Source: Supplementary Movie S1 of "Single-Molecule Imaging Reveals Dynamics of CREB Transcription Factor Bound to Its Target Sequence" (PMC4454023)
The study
The authors follow individual fluorescently tagged CREB molecules by microscopy, on DNA-coated glass and in nuclei of living mouse Neuro2a cells, to study how CREB interacts with DNA. CREB's target sequence is called CRE.

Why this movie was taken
It is the basic in vitro recording, with wild-type CREB and its target sequence; other movies use an unrelated sequence, mutant CREB or living cells. There are no cells here. Human HaloTag-CREB, made in a cell-free system and labelled with the red dye tetramethylrhodamine (TMR), was loaded into a flow cell whose cover glass carries short double-stranded DNA containing CRE. TIRF microscopy lights only a thin layer at the glass, so bright spots are TMR-CREB at or very near the surface; the DNA is not labelled. Single greyscale panel, 256 × 256 pixels. Images were taken at 10 per second and the movie plays in real time; there is no printed clock or scale bar, and some frames of the file are repeats.

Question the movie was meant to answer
How do individual CREB spots behave over time on a CRE-coated surface, and how long does each stay visible?

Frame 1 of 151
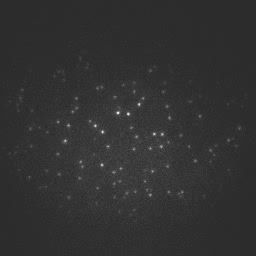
CREB is a transcription factor that pairs through its leucine zipper and grips DNA with the two adjoining basic regions, one on each half of the palindromic CRE (TGACGTCA in its full form). In neurons and other cells, phosphorylation of CREB at Ser133 helps it recruit the coactivator CBP and switch on genes, so how long CREB stays on a CRE bears on how long it can act there. Here that system is reduced to CREB and DNA: each HaloTag-CREB can carry one covalently attached TMR, and CREB from solution can land on the CRE-bearing glass, stay, and leave.

At this moment roughly a hundred CREB complexes are at the surface, scattered as separate, compact spots. Free molecules diffuse too fast to form such sharp spots in a 0.1 s exposure, so most of these are probably held on DNA, although sticking to bare glass would look the same. Brightness varies severalfold; some brighter spots could be dimers with two dyes, but illumination fades toward the edges, so brightness alone cannot give stoichiometry.

One frame shows occupancy, not kinetics. The coming frames will show when spots appear and vanish, with TMR bleaching a possible rival to dissociation.

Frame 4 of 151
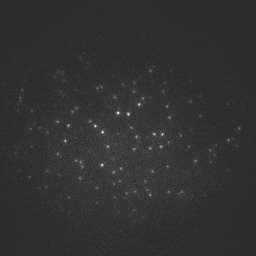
Most CREB complexes stay put while a few exchange, as expected if binding usually outlasts this interval of a few tenths of a second. Nearly all the spots, including the brightest, keep their positions, so these molecules are anchored rather than roaming the glass. Sliding along such short DNA would be too small to see.

Against that steady background, one CREB spot disappears within a single image step, and a second, on the lower left, fades into the background by the end. Each could be a complex releasing its DNA or its TMR bleaching. If a dimer carries only one dye, either would end the signal abruptly.

A new spot also appears beside a close pair on the left. Bleaching cannot create a spot, so this is probably CREB landing from solution, although a TMR recovering from a dark state is possible. Whether it is on CRE or on bare glass cannot be told from its arrival; how long it stays will be more informative.

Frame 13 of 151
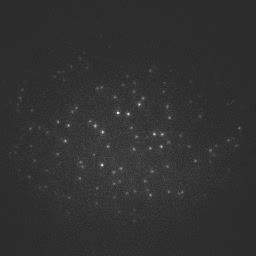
CREB shows a wide spread of dwell times: most complexes keep their hold through this interval of about 0.3 s, but one visits only briefly. That molecule lands in a gap near the middle, below the diagonal row of three spots. It forms a sharp, fairly bright spot in one exposure and is gone in the next, so it stayed for only about 0.1 s. Most other dyes survive the interval, including the brightest, so bleaching looks slow on this timescale and release is the likelier end, though TMR blinking remains possible. A brief stay could be CREB failing to settle on CRE, a weak contact with glass, or simply a short CRE binding.

A dimmer complex close by, already faintly lit earlier, becomes easier to see again and persists. It is displaced from the visitor, so it is probably a separate molecule whose weak signal fluctuates.

The spot beside the close pair on the left, probably the earlier newcomer, also vanishes, while the pair remains. Arrivals and losses run side by side, leaving occupancy little changed.

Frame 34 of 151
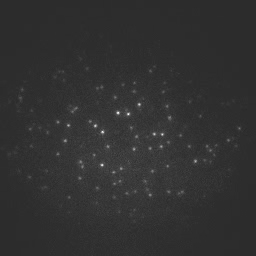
CREB keeps sampling the surface with short visits while a longer-lived set holds on, so the wide spread of dwell times is now clearer. Over this interval of about 0.7 s, at least four molecules land and vanish again, most of them within one exposure: one beside the right-hand member of the bright central pair, then others at separate places around the middle. Each comes and goes while its neighbours stay lit, so premature bleaching of them all is unlikely; rapid release from DNA or glass fits better, with TMR blinking still possible.

Other complexes change state more lastingly. The dimmer partner of the bright spot above and right of that pair holds steady for almost the whole interval, then drops to a faint trace in the last image, by dissociation, bleaching or a dye going dark. Two CREB spots strengthen or appear in the right-hand cluster, and a brighter complex to its lower left gains signal in the last image, perhaps from a second molecule landing too close to resolve.

The brightest complexes persist. They could be stable CREB–CRE complexes, but protein stuck to glass could last as long; the unrelated-sequence control must separate these.

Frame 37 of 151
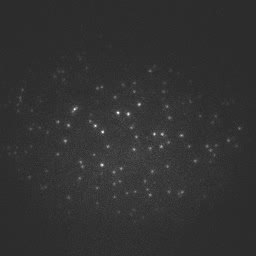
CREB is now landing on, and being lost from, places that already hold another molecule, so spot brightness changes in steps as well as switching on and off. At a dim close pair higher on the left than the one described earlier, a much brighter signal appears between the two members within one image step, probably a fresh CREB landing too close to them to resolve. A dim complex to the right of the bright right-central pair also doubles abruptly; its centre shifts slightly, which favours a neighbour arriving over a second labelled subunit joining the same CRE.

The bright complex at the lower left of the right-hand cluster does the reverse, losing the extra signal it had gained one image before and returning to its usual level. Because it comes back to its earlier brightness, a second CREB that visited for a single exposure, or a second TMR that blinked on, explains this better than bleaching of a long-held dimer. A dim spot just to its right disappears in the same step. Most other complexes hold on, so exchange remains limited to a minority.

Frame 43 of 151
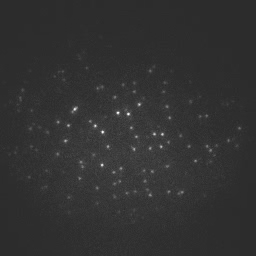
The extra signal to the right of the bright right-central pair has proved short-lived: it drops back to a dim spot within a few tenths of a second, and the centre appears to return slightly toward its earlier position. That favours a second CREB landing beside a longer-held one and leaving again, though blinking of a second TMR is still possible. By contrast, the bright newcomer within the close pair on the left stays, so arrivals near occupied places can have very different lifetimes.

Another brief visitor appears just below the right-hand member of the bright central pair and is gone by the end, while its neighbour stays bright. Farther right, a dim spot disappears as another appears some distance to its left. Separate loss and landing explain this more simply than one CREB hopping between DNAs, but the images cannot rule that out. A dim arrival also appears low in the centre. Most complexes, including the brightest, remain bound.

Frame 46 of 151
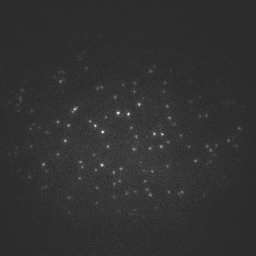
CREB molecules are still arriving from solution, and this short interval catches several landings close together in time. Two fairly bright complexes appear on the left side, one near the dim upper-left group and one farther down, and a dimmer one appears just left of the bright complex at the lower centre. All are absent at first and sharp by the end, so each probably bound within one or two exposures. They are far apart, which fits independent collisions with the surface. The upper-left arrival is offset from a dim spot, so it is probably a second molecule rather than that spot brightening.

Losses continue too: the faint neighbour above the right-hand member of the bright central pair disappears, by release, bleaching or blinking, while the bright molecule stays. The bright newcomer in the close pair on the left also holds on, though somewhat dimmer. The new arrivals' binding times are still open.

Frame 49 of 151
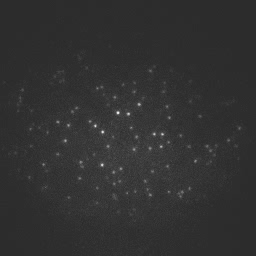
CREB releases are prominent in this interval, and they settle the fate of several recent visitors. The bright newcomer within the close pair on the left is lost in one image step, after a stay of about 0.4 s. The two dim members reappear at their old positions, so the extra signal was probably a third CREB that landed between them and left without displacing them, though bleaching or blinking of its TMR is possible.

Of the three latest arrivals, the one beside the bright lower-centre complex is already gone and the upper-left one is reduced to a trace, each after about one exposure, while the farther-down left one remains, somewhat dimmer. Losing two so soon fits weak or failed binding better than bleaching, as the brightest complexes persist. Dim spots left of the bright central pair and at the far right also vanish.

Landing continues: two CREB spots appear around the lower-right pair, so solution molecules still replenish the surface.

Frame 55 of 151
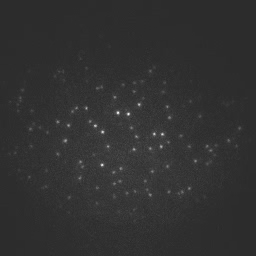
CREB exchange goes on at a handful of places while most complexes keep their hold through this interval of about 0.2 s. The clearest landing comes late: a fairly bright CREB spot appears in one exposure just above the diagonal row of three, beside a close dim pair. It is sharp at once and neither member of the pair is lost, so this is probably a separate molecule captured from solution, not a bound one moving across. A much fainter spot also appears above the bright central pair.

Losses come earlier. The farther-down left arrival, the last survivor of the recent three, disappears after a stay of only about 0.2 s. One spot in the tight lower-right group, one of its two newcomers, goes after about one exposure, while the other newcomer stays; a dim spot below the diagonal row also goes. Recent arrivals are thus lost out of proportion to the older bright complexes, which favours a short-lived binding class over bleaching, although brief contact with glass would look the same.

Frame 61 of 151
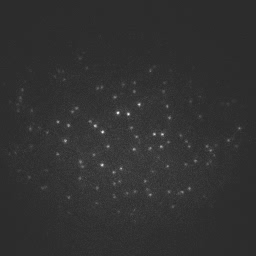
CREB's short-lived class gets another clear example: the fairly bright molecule that had just landed above the diagonal row is almost completely lost within one image step and is gone by the end, after a stay of a few tenths of a second. The dim pair beside it is still there, so this molecule probably came and went independently. Another visitor appears just above the dim spot below the right-hand member of the bright central pair, then disappears while that spot stays, again suggesting brief contact with DNA or glass, although TMR blinking could look the same.

Losses also reach a longer-held complex: a spot low and right of centre, present since before this interval, drops to a trace late on, by release or bleaching. CREB is meanwhile captured elsewhere, with one new spot below and right of the bright right-central pair that persists, and two late arrivals farther down on the right whose dwell times are still open. The brightest complexes all hold on.

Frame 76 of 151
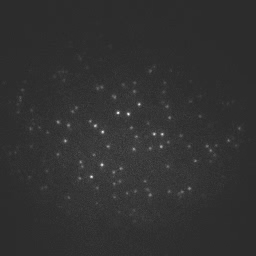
CREB is still being captured from solution while its short-lived class turns over around a stable core. Late in this interval of about 0.5 s, one of the brightest molecules so far lands below and left of the bright lower-centre complex. It is faint in one exposure and fully bright in the next, as expected if it landed near the end of an exposure already carrying its dye or dyes. Its brightness would suit a dimer with two TMRs but does not prove one, and its dwell time is still open.

A briefer visitor lands beside the upper-left member of the diagonal row, making that signal elongated for a few tenths of a second. The original spot then remains alone, so two neighbouring molecules explain this better than one CREB moving.

Several dim spots on the right, probably including recent arrivals, are lost early, and another near the bottom goes later, by release or bleaching. The bright central and diagonal complexes all hold on, as a small, long-lived class would.

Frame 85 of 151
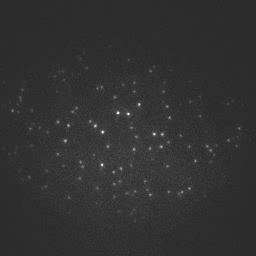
The bright CREB that had just landed below and left of the bright lower-centre complex gives up its place after a stay of only about 0.3 s. It holds steady for two exposures, falls to a little over half its signal in the next, then is gone. The dim stage lasts a single distinct image, so departure partway through that exposure explains it simply. A dimer carrying two TMRs could look the same if one dye bleached before the complex left, or if the subunits separated. High brightness therefore does not guarantee a long dwell.

Just above and left of the bright central pair, an elongated signal becomes a single compact spot, so one of two neighbouring molecules has probably left or bleached. CREB is still being captured from solution: a new complex appears at the far-left edge and is still there at the end of the interval, and fainter ones arrive late. The older bright central and diagonal complexes all remain.

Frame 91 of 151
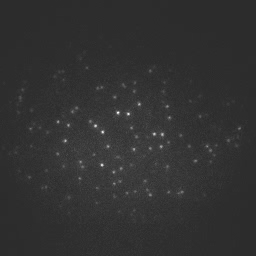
CREB's short-lived class turns over again in this interval of about 0.2 s. The far-left newcomer is lost early, after about 0.2 s in all, by release or bleaching. A fresh CREB lands above and right of the bright lower-centre complex, forms a sharp spot, then falls to about half that signal by the end. The dimmer stage could mean that it left partway through an exposure, or that one of two TMRs went dark.

Two other complexes disappear early: the right-hand member of the lower-right pair and a dim one near the top. The first is the surviving newcomer seen landing there earlier, so it held for about 1.3 s, far longer than most visitors. Fresh arrivals can therefore have stays between the briefest and the lasting ones. Late on, the dim spot above the bright central pair becomes elongated, probably because a second CREB has landed beside it.

The bright central and diagonal complexes keep their hold. Their survival argues against rapid bleaching as the general cause of brief visits, but does not show that they are bound to CRE.

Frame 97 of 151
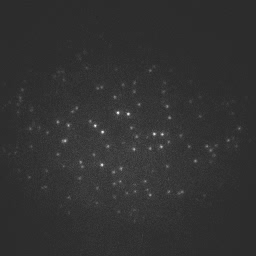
One of CREB's long-held complexes loses part of its signal without giving up its place. The bright spot above and right of the central pair drops early, within one or two exposures, to a lasting dim level, with no clear shift in position. This would suit a CREB dimer still on its DNA after one of two TMRs bleached; departure of an unresolved neighbour, or a dye gone dark, could look the same. So a drop in brightness need not end a binding event.

Short visits continue. The second molecule above the central pair is gone early, as is the faint trace above the lower-centre complex. A dim visitor appears above the upper end of the diagonal row and is gone by the end. Late on, the bright complex to the left of and below that row becomes two adjoining spots, probably because another CREB has landed beside it; its dwell time is open. The other bright complexes hold on.

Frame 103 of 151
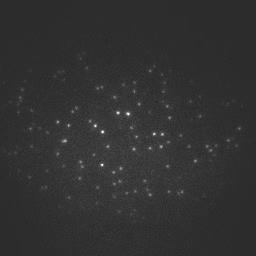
CREB shows here that a landing next to an occupied place need not disturb the resident. A molecule about as bright as the long-lived lower-centre complex binds just above it, forming two touching but distinct spots, and is gone in the next exposure, after a stay of about 0.1 s. The older spot keeps its position and roughly its brightness. Two spots that light microscopy can separate are much farther apart than the subunits of one dimer on a single CRE, so this was probably a separate CREB on neighbouring DNA or glass, lost by quick release or, less likely, bleaching or blinking.

A fainter visitor just left of a moderately bright complex below the central pair also comes and goes within one exposure. The newcomer beside the bright complex left of the diagonal row holds on.

Late on, the right-hand member of the bright central pair becomes brighter and slightly broader, probably because another CREB has landed too close to resolve. A dim arrival also appears near the top; both stays remain open.

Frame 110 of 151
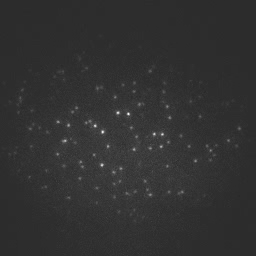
CREB continues to visit places beside longer-held molecules without displacing them. The extra signal on the right-hand member of the bright central pair is gone early in this interval, leaving a compact spot at the original position. The added molecule therefore stayed at most a few tenths of a second, probably a neighbouring CREB that released quickly, although a second TMR blinking on and off would look much the same.

Capture from solution resumes late. A separate spot forms just left of the upper-left member of the diagonal row, and fainter ones appear beside the dim complex to the right of and above the central pair and below the tight right-hand cluster. An earlier visitor also landed beside that diagonal-row member, but whether the same DNA has been rebound cannot be resolved.

A dim spot near the top, possibly the recent arrival, is lost by release or bleaching. The newcomer beside the bright complex left of the row holds on, as do the brightest complexes.

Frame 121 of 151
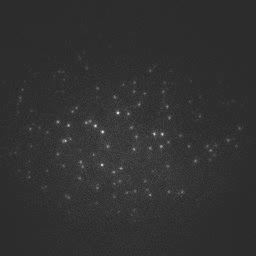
One of the oldest and brightest CREB complexes loses much of its signal but keeps its place. Early in this interval, the right-hand member of the bright central pair drops within one or two exposures to a dim level, then stays there at the same position while its partner remains bright. As with the complex above and right of it earlier, a CREB dimer still on its DNA after losing one of two TMRs would explain this, as would departure of an unresolved neighbour. Dyes on long-held molecules may therefore be starting to bleach, so the longest visible stays could underestimate true binding.

Turnover continues: the faint arrival right of and above the pair is soon lost, as is the right-hand member of a dim pair at the upper left. CREB lands above and right of the central pair and just right of the bright complex left of the diagonal row; both newcomers persist. The recent arrival beside the row also holds on, longer than many visitors.

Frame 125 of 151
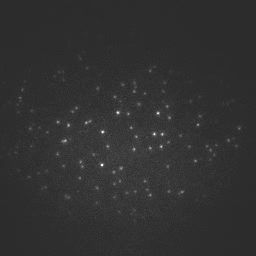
One of CREB's long-lived complexes now reaches the end of its visible stay, in what looks like two stages. The bright middle member of the diagonal row drops early to a dim level at the same place, then is gone by the end. A CREB dimer losing one TMR before releasing its DNA could do this, as could two TMRs bleaching in turn. A departure partway through an exposure is also possible, because the dim stage may be one repeated image. Its bright lower-right neighbour stays, so this was a single-complex event rather than a general loss.

The newcomer right of the bright complex left of the row falls to a trace, so its persistence was brief. A dim visitor just below the row's upper end also comes and goes.

Late on, CREB is captured again: a bright molecule lands above the right-central pair and a dimmer one farther right, each absent and then sharp within at most two exposures. Their dwell times are open.

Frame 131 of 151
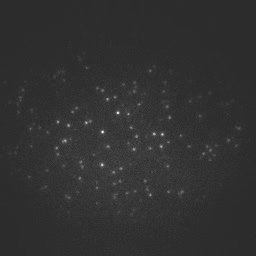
CREB's two latest arrivals are lost within this short interval, adding to the brief-visit class. The bright molecule above the right-central pair falls to a dim level at the same place, then is gone, after a stay of a few tenths of a second. Two TMRs lost in turn could do this, but so could one departure partway through an exposure, as the dim stage may be a repeated image. The dimmer arrival farther right fades, then also vanishes. Two new losses among stable neighbours fit quick release better than bleaching.

Capture resumes late: two CREB molecules land above and left of the bright central pair, another on the left just above a dim resident, and one beside the tight right-hand cluster. A spot below and left of that cluster disappears in the same step; separate loss and landing is simpler than a hop between DNAs. The brightest older central complexes hold on, so CREB exchange remains concentrated in a short-lived minority.

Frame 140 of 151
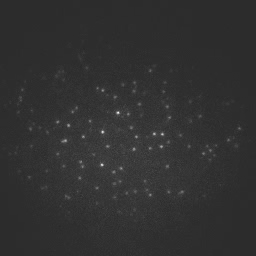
CREB's short-lived class keeps emptying while the oldest complexes hold. The recent arrival on the left, just above a dim resident, is lost early after a single exposure, and a bright molecule above and left of the bright central pair, one of the two that had just landed there, follows mid-interval after about 0.2 s; the other stays. Their neighbours remain, so quick release from DNA or glass fits better than bleaching. A dim visitor below the right-central pair also comes and goes within a few tenths of a second.

The arrival beside the upper-left member of the diagonal row lasted longer, about 1 s. It drops to roughly half its usual signal in its last image, then vanishes. Departure partway through that exposure explains this simply, though a dimer losing one TMR just before release is possible. In the same step a new spot appears below and left of it; this is probably an independent landing, as no intermediate position links them. Its dwell time is open.

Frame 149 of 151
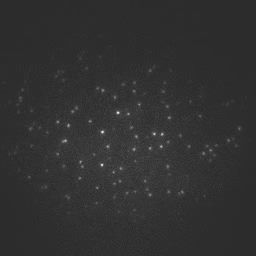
CREB ends the movie as it has behaved throughout, with brief visitors turning over around complexes that hold on. A moderately bright complex left of and slightly below the bright central-left one, the newcomer whose dwell was left open, is lost early after a stay of only about 0.1 s, by release or bleaching. Another CREB then lands just above the right-hand member of the bright right-central pair and is gone an exposure later, leaving the pair lit. A fainter visitor repeats this above the dim companion of the brightest upper-central complex. Faint spots low in the centre and lower right are probably late arrivals.

The three brightest complexes remain, as do most of those lit at the start, so their visible stays are cut off by the end of the roughly 5 s recording and are only minimum values. The movie supports at least two kinds of stay, brief and lasting. In the companion recordings with unrelated κB DNA or mutant CREB, brief visits are also common but only one to three spots last throughout. Lasting stays therefore probably reflect CRE recognition for the most part, although a few stuck molecules cannot be excluded.

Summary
CREB finds its sites by colliding from solution. Bound molecules hold still long enough to form sharp TMR spots, and loss of the spot means release or a dark dye. The recording lasts about 5 s: 51 distinct images at 10 per second, nearly all shown three times.

About a hundred CREB complexes were present throughout, with occupancy steady. Of about 80 clear enough to follow from the start, about 70 were lit at the same place to the end and seven were lost, although unresolved rebinding cannot be excluded.

Around this large, long-lived set, brief visitors arrived throughout, most for 0.1–0.2 s. A very bright one landed around frame 76 (about 2.5 s) and left within about 0.3 s. Two older bright complexes fell to about half their signal (frames 91–97 and 110–121), and the middle diagonal complex disappeared by frame 125.

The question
Largely answered within a 5 s window. Individual CREB spots appear abruptly, stay fixed and usually vanish abruptly. Of about 60 arrivals that also ended, roughly 80% stayed 0.2 s or less, half of them for one exposure; the longest stayed about 1.5 s, and one lower-right arrival about 1.3 s (frames 49–85). Six arrivals were still there at the end. One in the right-hand cluster, arriving around frame 34, stayed for the remaining 4 s. One beside the bright complex left of the diagonal row, from about frame 94, stayed for the last 2 s.

Bleaching is slow here: long-held spots ended at about their starting brightness, and only two of 58 fell to half. Lifetimes of the lasting class are still only minimum values.

The companion recordings help. With unrelated κB DNA or either mutant CREB, only 5–9 spots were clear at the start and one to three lasted throughout, while brief visits were about as common as here. Lasting stays therefore need both the CRE and intact CREB; most brief visits need neither. Protein dose and surface preparation cannot be compared from the movies.

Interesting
First, some CREB complexes lose signal in steps without moving. Two long-held ones halve and stay there (frames 91–97, 110–121), which suits a dimer losing one of two TMRs, though an unresolved neighbour could do the same. Dim stages seen just before other spots vanish last one image and could be departures partway through an exposure. Confidence is high for the two steps, moderate for their cause. Step counting at several laser powers, and two-colour dimers, would test it.

Second, CREB visitors often land beside residents without displacing them (frames 43–49, 97–110). They do so no more often than randomly shifted positions would, so chance on a crowded surface is enough. Confidence is high that it occurs; there is no evidence here for attraction.

Third, the lasting stays are longer than expected from one bulk study: an isolated CREB bZIP fragment leaves CRE DNA at about 2.4 per second, a mean stay near 0.4 s [PMC11514473]. Full-length protein, buffer, rapid rebinding to dense DNA, or sticking could account for the gap. Confidence in the contrast is moderate, low on its cause. Longer recordings with intermittent illumination, unlabelled competitor CRE in solution, varied DNA density, and DNA-free and HaloTag-only controls would separate these.

